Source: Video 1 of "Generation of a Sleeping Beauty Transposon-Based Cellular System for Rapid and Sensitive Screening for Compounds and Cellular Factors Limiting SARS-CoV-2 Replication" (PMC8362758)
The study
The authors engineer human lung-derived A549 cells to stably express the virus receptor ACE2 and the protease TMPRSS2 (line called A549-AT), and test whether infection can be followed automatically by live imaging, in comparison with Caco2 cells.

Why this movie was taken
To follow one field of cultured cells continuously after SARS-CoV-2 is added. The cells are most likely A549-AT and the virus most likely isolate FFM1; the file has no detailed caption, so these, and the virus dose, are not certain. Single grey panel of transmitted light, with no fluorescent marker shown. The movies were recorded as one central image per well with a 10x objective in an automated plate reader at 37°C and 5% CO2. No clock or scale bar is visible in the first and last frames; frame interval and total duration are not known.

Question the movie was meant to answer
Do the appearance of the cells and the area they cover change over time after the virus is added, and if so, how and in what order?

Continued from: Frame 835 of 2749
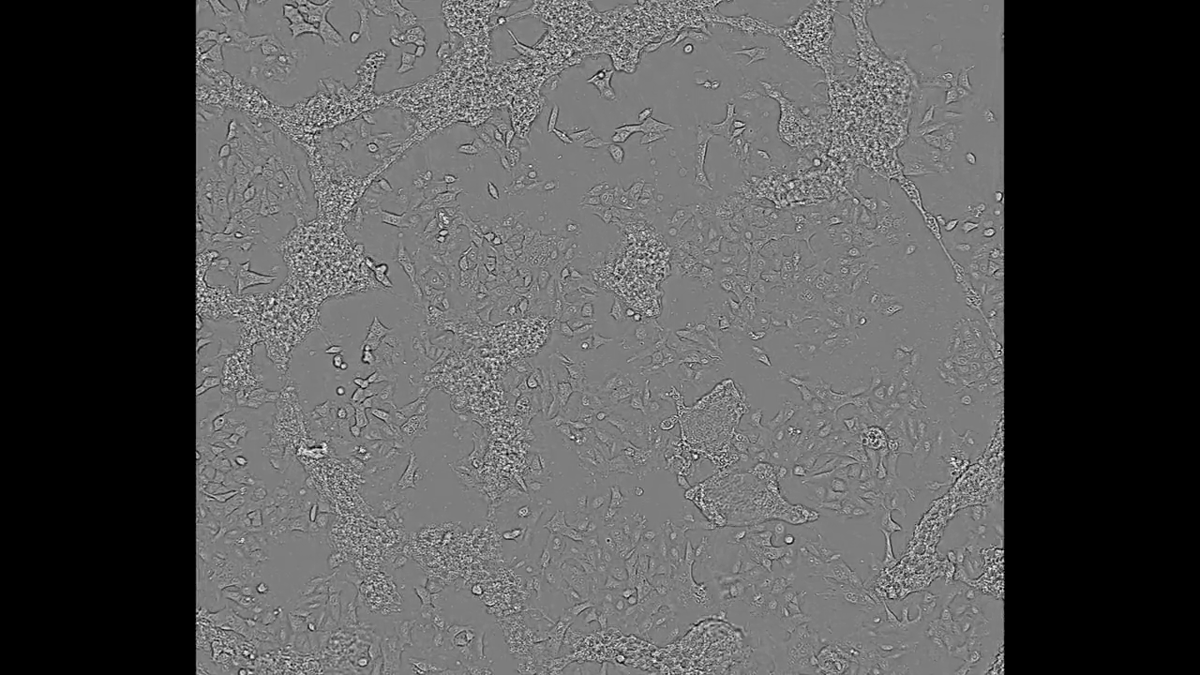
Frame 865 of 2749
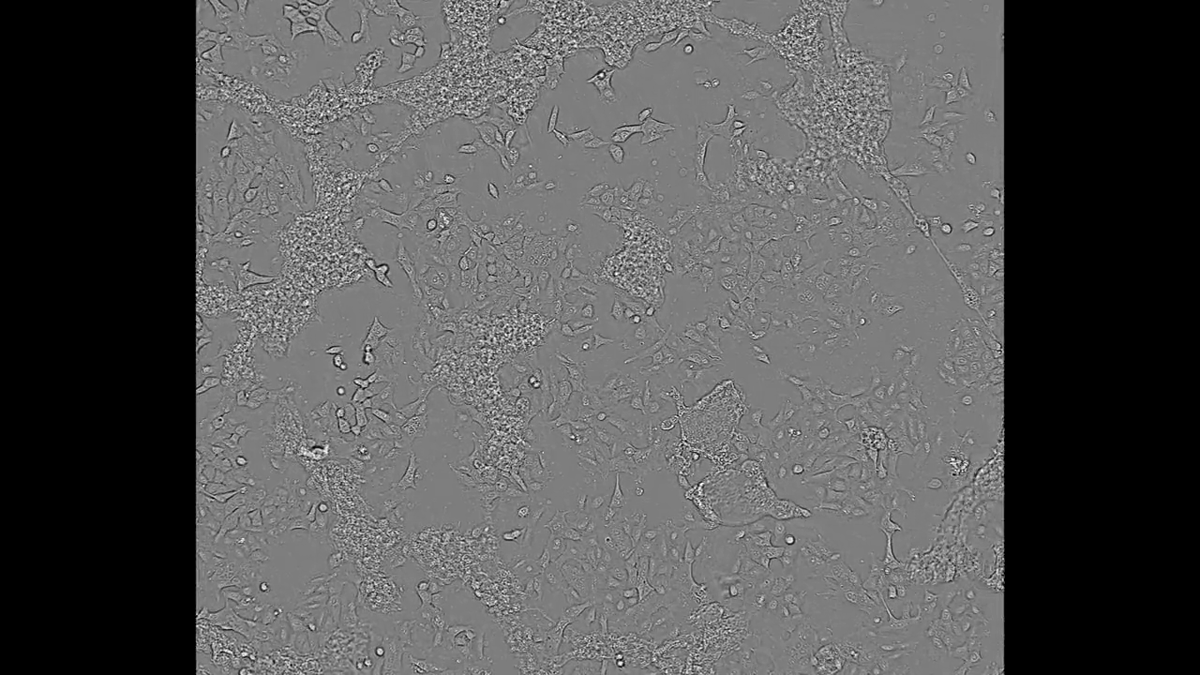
The syncytial masses are now losing their grip and tension one by one. The rounded lobe along the lower edge lost its smooth rim by frame 845. The straight strand between the upper and left cords then slackened and became patchy from about frame 850, without a clear recoil. The lower-right cord lost its taut borders more gradually: from about frame 846 its near end drew back and its fine detail faded step by step, leaving a shorter, hazy patch. Nearby separate cells stay equally sharp throughout, so this is not a field-wide focus change, but a mass lifting off the dish would itself blur. Anchor release and lifting therefore fit best; failure of the cortex or membrane is possible, but no viability dye is present.

The large right-hand syncytium kept drawing inward while its lower arm faded and loosened. Its long tether remains straight, and the two lower central masses keep crisp edges, so failure is not synchronous. A round cell beside the central cord became a tight pair by frame 865, probably by division, though two rounded neighbours could look the same.

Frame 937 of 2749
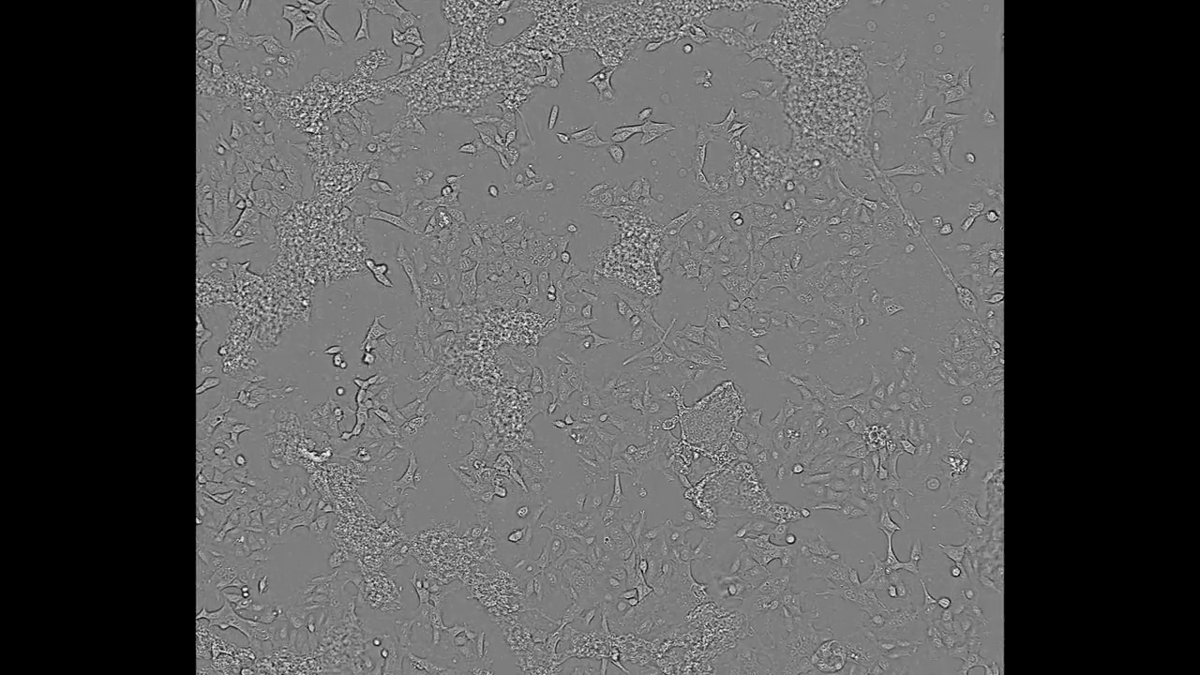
The remaining syncytial masses are losing their links and coarsening at different times, while unfused cells survive around them. The lower of the two central masses, long held taut, gives way between frames 913 and 925: its smooth outer rim breaks into ragged clumps, while the upper mass keeps its crisp border. Separate failure times fit local loss of adhesion or cortex better than one field-wide event.

The hazy lower-right patch withdraws toward the field's edge, mostly by frame 889, exposing spread cells. It is therefore still being pulled as a body, which supports anchor release and lifting over simple lysis in place.

The slack strand between the upper and left cords fades out by about frame 901, and their remaining neck thins. The large right-hand mass draws in its outer border and becomes lumpier, perhaps as clustered nuclei and degenerating cytoplasm round up.

Two round cells near the left cord become pairs by frame 877, so unfused cells are probably still dividing.

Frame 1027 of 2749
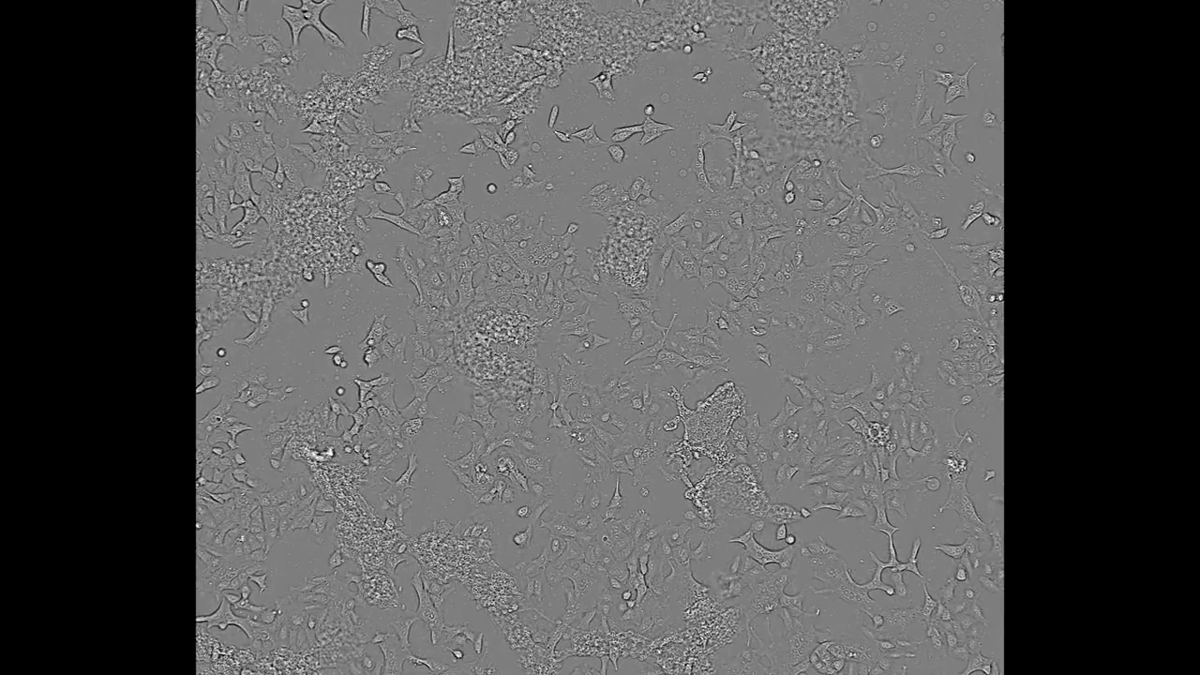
The syncytial masses are now rounding up and coming loose in place, as remaining adhesions fail. The left cord's lower arm shows this first: between frames 952 and 982 it goes from crisp and granular to hazy and loose, and spread cells appear at its edge. It is probably lifting off the dish, because neighbouring cells stay sharp while it alone blurs; haze by itself does not show lysis. The stretch of upper cord that runs toward the large right-hand mass is losing fine detail in the same way.

The left central branched cord draws in its lower arm mostly by frame 982, then compacts into a rounded mass, leaving individual cells where the arm lay. The large right-hand mass keeps moving inward, its lower part blurring and the upper part of its tether being lost. The neck between the upper and left cords narrows but still spans them as a granular band.

The upper of the two lower central masses and the lower-left cord barely change, so detachment remains local. A tight round pair beside the left cord spreads out again, probably daughter cells re-adhering after division.

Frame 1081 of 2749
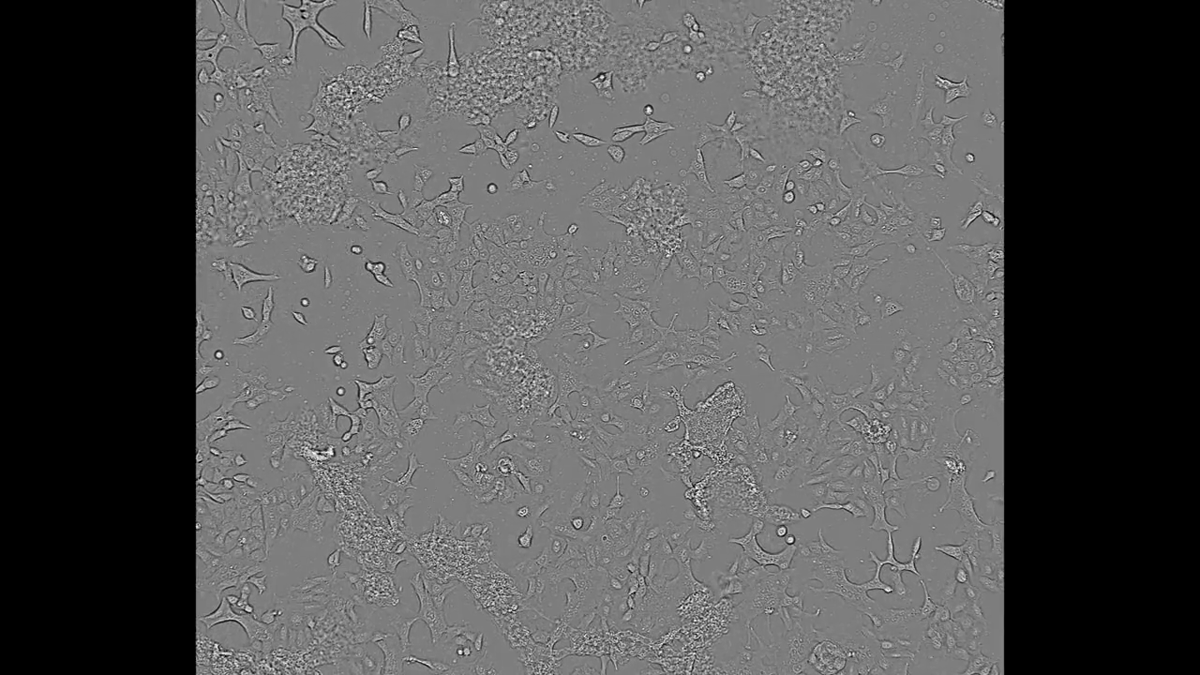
The syncytial masses are shifting from slow compaction to tearing loose and being pulled onto their remaining anchors. The left mass shows this best. Its lower arm turns hazy and withdraws upward from about frame 1045, uncovering a spread, star-shaped cell. Its neck to the upper cord thins, then blurs and shifts aside after about frame 1061, but hazy material still bridges the gap, so I read this as lifting rather than parting. Between frames 1072 and 1081 the whole body moves toward the upper cord, away from its old lower edge, leaving cleared surface and a few separate cells. The sudden shift after slow thinning suggests that the last adhesions on one side failed under load while the link still pulled.

The rounded left-central mass splits instead: a notch deepens from one side by frame 1045, and the two lobes draw apart, so internal cohesion can fail too. The small central piece pulls up and loosens, exposing cells beneath. The stretch of upper cord running to the large right-hand mass has become a haze over sharp cells, probably because it too has lifted off.

The crisp upper of the two lower central masses and the lower-left cord hold. Covered area is still lost patch by patch.

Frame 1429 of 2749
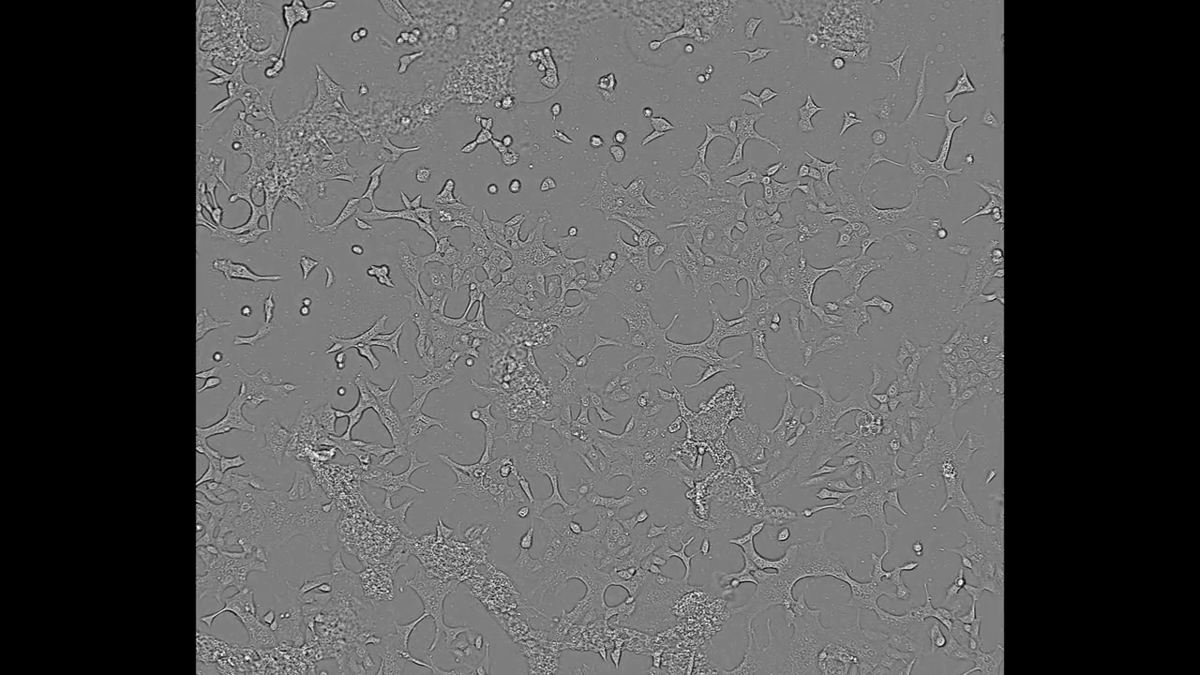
The upper syncytial network now comes off the dish, and damage begins to reach the separate cells. The large right-hand mass and the cord beside it fade to a haze by about frame 1180, then condense into clumps at the field's upper edge, leaving sharp, spread cells where they lay. The small central piece goes with them: it blurs between about frames 1186 and 1201 and appears to be carried toward the withdrawing mass. The link between left mass and upper cord holds instead, joining them into one band by frame 1139 that is taut at 1197 and then thins. Loss of adhesion with links intact probably lets the network recoil as one body. The lower cords hold.

In the cleared ground below the left mass, two spindle cells shrink and round up by about frames 1111 and 1197 and stay round. One lies beside an older round cell and makes a false "pair", so a pair alone does not prove division. Compact round bodies become about twice as common across the field, and their lasting rounding fits dying cells better than mitosis.

Elsewhere, neighbouring cells gradually draw into thick, branched clusters with smooth concave edges, and rounded gaps open in the central sheet. A stippled, border-poor patch at the lower right has the same arched margin, perhaps a second round of fusion, though contraction alone could explain it.

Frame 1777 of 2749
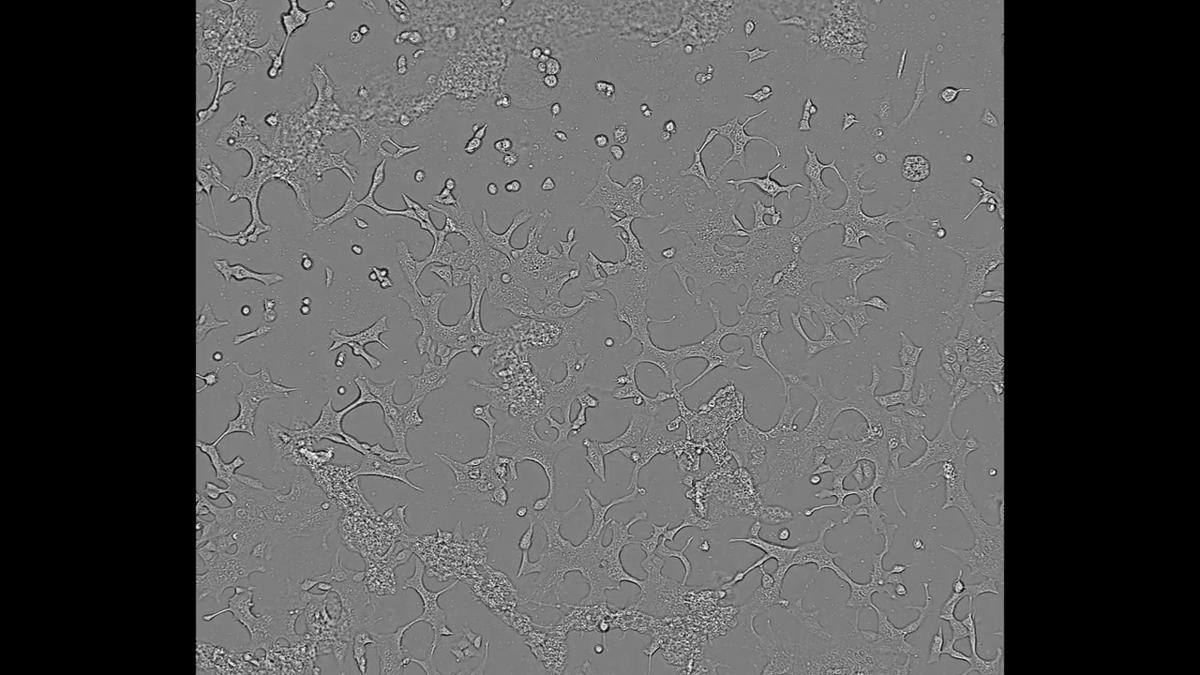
The cells that outlasted the first collapse now appear to be forming syncytia themselves, which supports the second round of fusion I suggested earlier. In the central sheet, and between the old lower cords, many individual outlines are replaced by continuous stippled bodies with smooth, arched edges. Rounded gaps widen as these bodies draw into branches. Tight packing and contraction could mimic some of this, but so much border loss favours spike-driven fusion among late-infected cells. This wave is slower and patchier than the first, probably because fewer neighbours remain in contact.

Toward the right, a branched body shortens to an oval by frame 1661, then becomes a large granular ball by 1719, as expected of a small syncytium losing its adhesions. Below the left mass, separate legs merge into one taut arch by 1603.

Isolated cells fail individually: one triangular cell stays spread until 1661, then is round from 1719, probably dying. The old lower cords barely change, so new loss of coverage comes mainly from the former survivors.

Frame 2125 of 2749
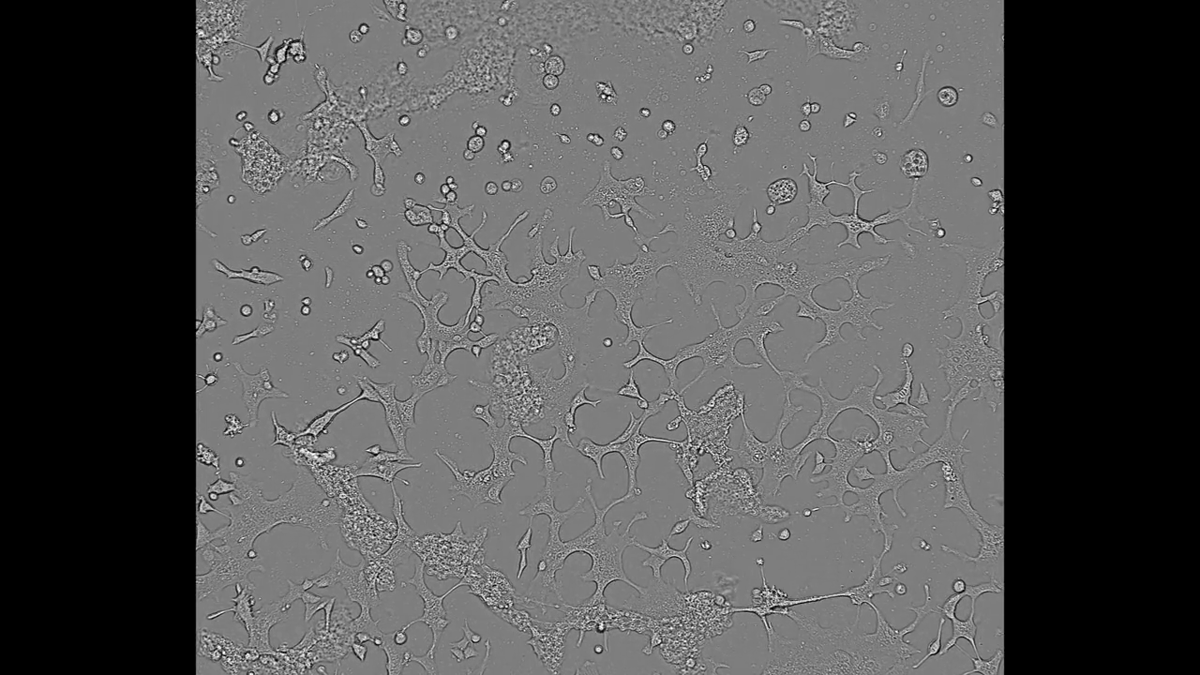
The second wave of syncytia is now failing as the first did, but piece by piece. The arched body beneath the left mass loses its outlying feet and collapses into a compact triangle by frame 1835, then only coarsens and rounds. Rapid recoil followed by slow compaction fits anchors giving way under stored tension. The chain joining that mass to the central sheet separates by frame 1893: one spindle cell stays spread, while the sheet-side cells draw back and bead up.

Toward the right, a star-shaped body rounds into a large granular ball by frame 1893 and keeps that form. It is much bigger than a rounded single cell, so it was probably already a small syncytium. The taut body beside the lower cords still has its branches at frame 2067, but is drawn into a narrow, straight strand by 2125.

The central sheet thins into branches around widening gaps. Several isolated cells remain spread, perhaps because they have no neighbours to fuse with, or are uninfected.

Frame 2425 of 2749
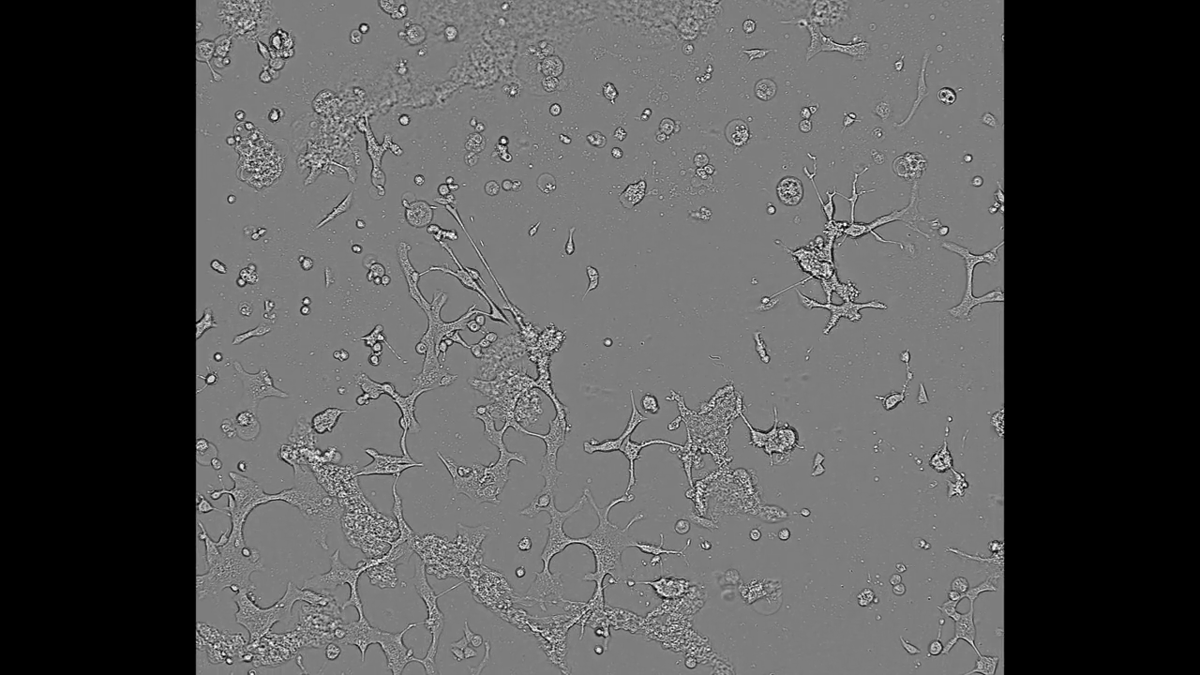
The second wave of syncytia is now failing on a large scale, clearing most of the right half and centre of the field. The order follows the links between bodies. The lower-right patch went first, by about frame 2225. The branched body above it then condensed into a knot and a taut cord by 2275. That cord broke by 2325; one end recoiled onto the old central mass and rounded into a granular lump. The central sheet gave way between 2225 and 2325, leaving a right-hand remnant that clumped by 2375 and a left-hand part that drew into straight strands by 2425. Cover accordingly falls much faster after about frame 2225 than in the hundred frames before. Shared tension probably shifts load onto the remaining anchors as each fails, though similar infection timing could give the same order.

Small triangular cells beside the withdrawn body keep their shape, so they were probably not fused. The two old central masses barely move, perhaps because they are already dead and inert. One granular ball turns ragged, probably breaking up.

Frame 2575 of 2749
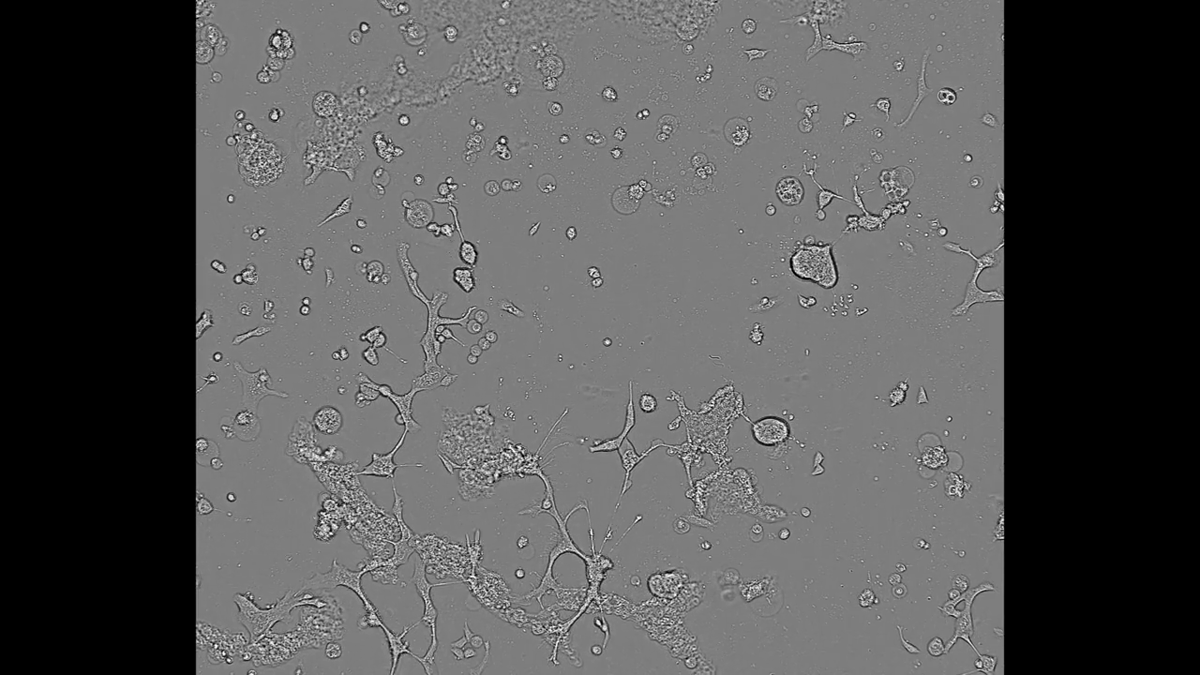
The second-wave syncytia are now passing from stretched cords to detached balls, and some are then breaking open. The straight strands of the central sheet's left part failed first, mostly by frame 2450, and the freed ends beaded into compact lumps. To the right, the knotted body pulled in its lower arms, shedding droplets. It parted from its upper branches by about frame 2550 and became one large, smooth-edged mass, so its cortex could still hold tension. The arched sheet at the left edge thinned to a band by frame 2525, then parted and clumped against the old cord.

A smooth body formed on the central granular remnant by frame 2500, but lost its rim between 2550 and 2575, probably by rupture. Pale balloons beside several dying bodies are probably membrane blisters swelling with fluid, which favours lytic death, though no viability marker confirms it.

Two more isolated spindle cells have rounded. The branched body left of centre still holds, as do a few triangular cells.

